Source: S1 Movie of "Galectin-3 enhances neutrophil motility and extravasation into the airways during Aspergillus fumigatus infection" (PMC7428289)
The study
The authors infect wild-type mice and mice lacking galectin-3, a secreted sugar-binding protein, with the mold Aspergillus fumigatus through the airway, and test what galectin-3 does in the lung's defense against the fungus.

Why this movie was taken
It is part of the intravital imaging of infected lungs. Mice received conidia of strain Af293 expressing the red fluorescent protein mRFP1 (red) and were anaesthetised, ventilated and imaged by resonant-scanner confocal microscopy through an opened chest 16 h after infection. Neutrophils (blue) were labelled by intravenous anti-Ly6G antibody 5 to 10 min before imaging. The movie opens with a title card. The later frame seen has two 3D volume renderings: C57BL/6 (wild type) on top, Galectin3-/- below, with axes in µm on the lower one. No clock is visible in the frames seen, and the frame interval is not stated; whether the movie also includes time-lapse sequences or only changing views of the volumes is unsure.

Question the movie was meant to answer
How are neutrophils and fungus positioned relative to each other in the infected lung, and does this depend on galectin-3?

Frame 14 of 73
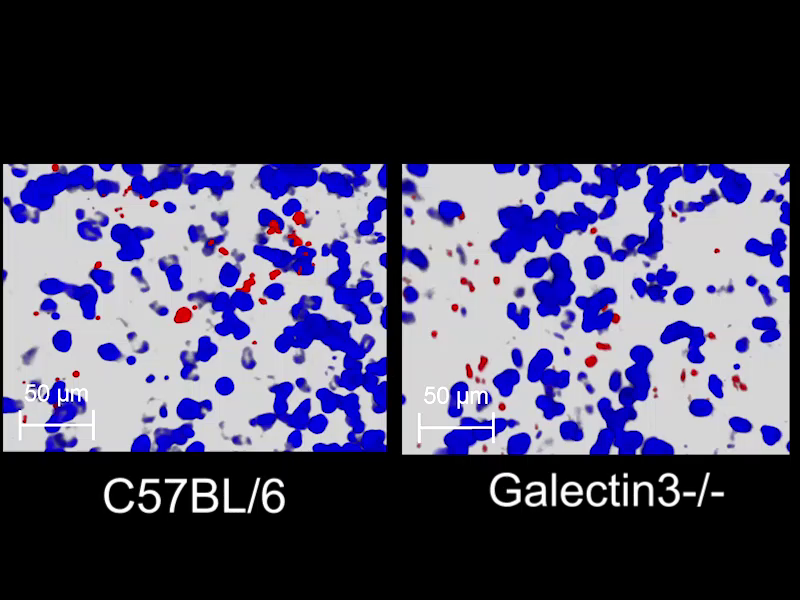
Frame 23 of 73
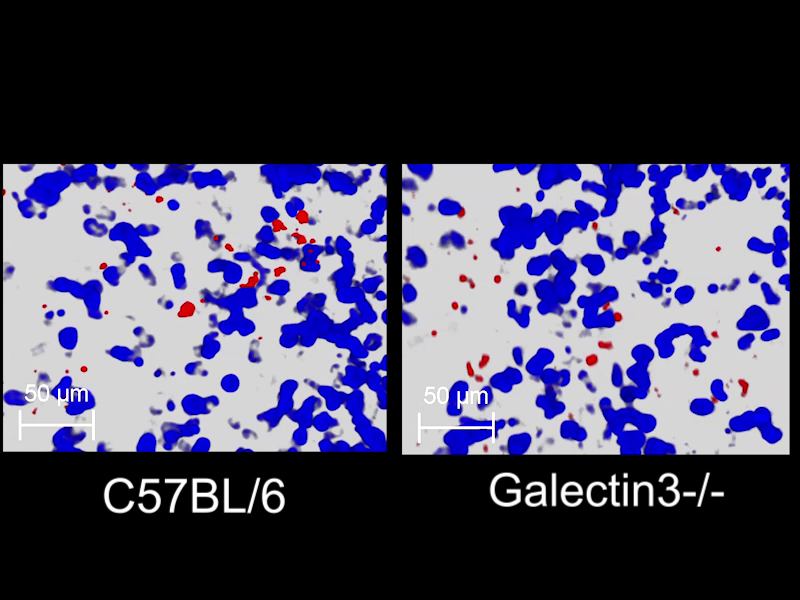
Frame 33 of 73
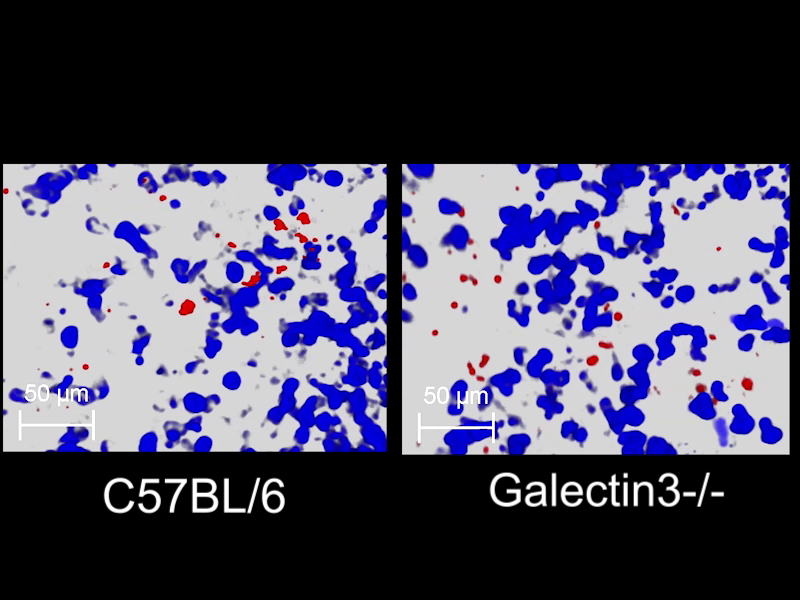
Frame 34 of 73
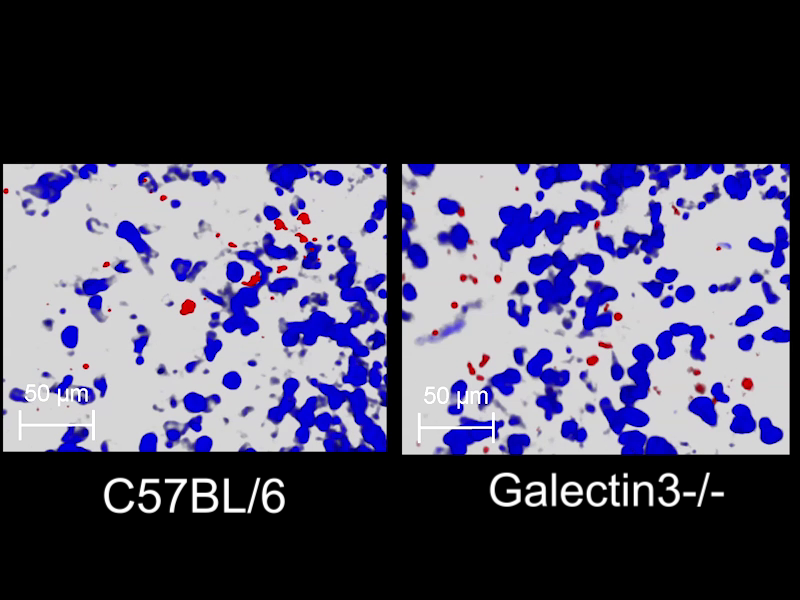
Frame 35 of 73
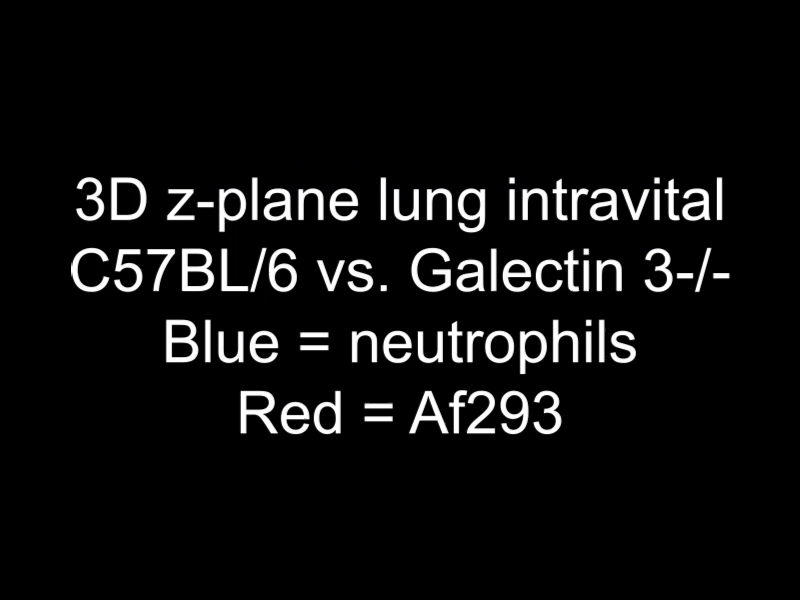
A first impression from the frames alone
Neutrophils and fungus share depths in wild type but form separate tiers without galectin-3. Frames show: wild-type fungal bodies lie within and below the Ly6G layer. Galectin-3-deficient fungus lies almost entirely at or below the lower face of an equally conspicuous layer, and several top-view bodies have no labelled neighbour. Known: intravenous anti-Ly6G given minutes before imaging favours neutrophils in vessels. Inference: galectin-3 may help neutrophils pass from capillaries to fungus in airspaces rather than help them arrive. One field per genotype, opaque rendering and local anatomy limit this.

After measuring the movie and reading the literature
Fungus sits below neutrophils in galectin-3-deficient lung
In the one field shown per genotype, visible mold bodies in a galectin-3-deficient mouse lung mostly lie below the labelled neutrophil layer (10 of 11 against 9 of 13 in the normal lung at the start, growing to 13 of 14 against 7 of 14), a difference the authors already published.

Neutrophils must leave lung vessels to reach a mold growing in the airspaces. The first reader saw fungus mixed with neutrophils in wild type but in a separate tier below them without galectin-3, and inferred that galectin-3 helps neutrophils cross rather than arrive.

The limits come first. The movie gives one field per genotype as opaque renderings, with no vessel label and no raw depth data. Tests needing 3D distances or more mice cannot be run. In the first side view, 9 of 13 visible wild-type bodies already lie below the layer, against 10 of 11 in the knockout (p=0.33); only 3 of 8 sampled frames pass p<0.05. The translucent Fig 6B, apparently the same fields, reveals fungus within the lower part of the knockout layer. 'Separate tiers' therefore fails.

A weaker statement survives. The pixel share below the layer averages 0.57 in wild type and 0.89 in the knockout, with the same direction in all nine settings. The top view is clearer: at the start 13 of 24 wild-type bodies touch a labelled neutrophil, against 3 of 26 knockout bodies (p=0.002). Wild-type contact exceeds random placement in 11 of 12 frames tested, while knockout contact is at chance, not below it. This gap also narrows: it passes p<0.05 in 5 of 12 frames and is absent by frame 34, as wild-type signal drifts and thins.

The source paper reports this result in its text, Fig 6B-C with five mice per group, and the movie legend. It also makes the same inference: normal lung but reduced airway neutrophils, a larger vascular share, and poorer airway entry of wild-type neutrophils in knockout hosts, summarised in Fig 7. A caution is that only about 13% of knockout lung neutrophils are intravascular at 36 h, so a capillary block alone cannot explain where most of them sit; reduced motility is a broader account.

Cause and compartment remain untested in the movie. The violet antibody, injected 5 to 10 minutes before imaging, should favour vascular cells and fade with depth (established knowledge), so unseen neutrophils near deep fungus are possible. Raw stacks with a genetic reporter and vessel label would decide.

The nearest paper is the source itself; related airway-neutrophil studies lack this geometry. Only the chance comparison and depth fractions are mine, from one field each. The finding is right in direction, overstated in degree and already published.

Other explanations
Shares are contributions and overlap. 1) Opaque display hides fungus in the knockout layer: partly true (Fig 6B) and wild-type values move as blue thins; does not remove the difference in the translucent figure by eye; 20% as main cause of the tier look. 2) Field choice, tilt, local anatomy: wild-type layer slopes and one knockout cluster near x=245 um holds much deep red (by eye); 30%; not testable with one field. 3) Depth loss of label: Brilliant Violet 421 is violet-excited and should fade faster with depth than mRFP1 (established knowledge); 25-35%; needs raw stacks. 4) Unlabelled airspace neutrophils around deep fungus after a 5-10 min intravenous label; 30%; needs a genetic reporter. 5) Drift or focus change: wild type drifts up to 8 px and loses blue, making late frames unreliable; but the top-view difference is strongest at the first frame.

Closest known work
PMC7428289 (source, opened in passages): same observation, apparently same fields, same interpretation. Left as new: only my depth fractions and chance comparison for one field each. PMC7398701 (opened in passages): ethanol-fed mice with A. fumigatus have fewer airway neutrophils at 24 h; no galectin-3, and intravital imaging was of cremaster. PMC9393216 (opened in passages): a galectin-3 inhibitor lowers interstitial and alveolar neutrophils after LPS, and it says global deletion reduced both; the source instead finds normal total lung numbers. PMC11148175 (opened in passages): galectin-3 and neutrophils in Pseudomonas defence, about killing rather than placement. PMC8435800: search hit only.

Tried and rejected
Edge-definition artefact: rejected, 9 of 9 settings agree in direction. Unequal neutrophil cover as cause of the top-view gap: rejected at frame 14, and the chance comparison corrects for cover in each frame. Active avoidance in the knockout: rejected, contact is at chance. Complete knockout separation: rejected by Fig 6B. Significant side-view difference throughout: rejected, 3 of 8 frames. Could not be run: 3D distances, depth attenuation, more fields (only rendered frames, no raw stacks).

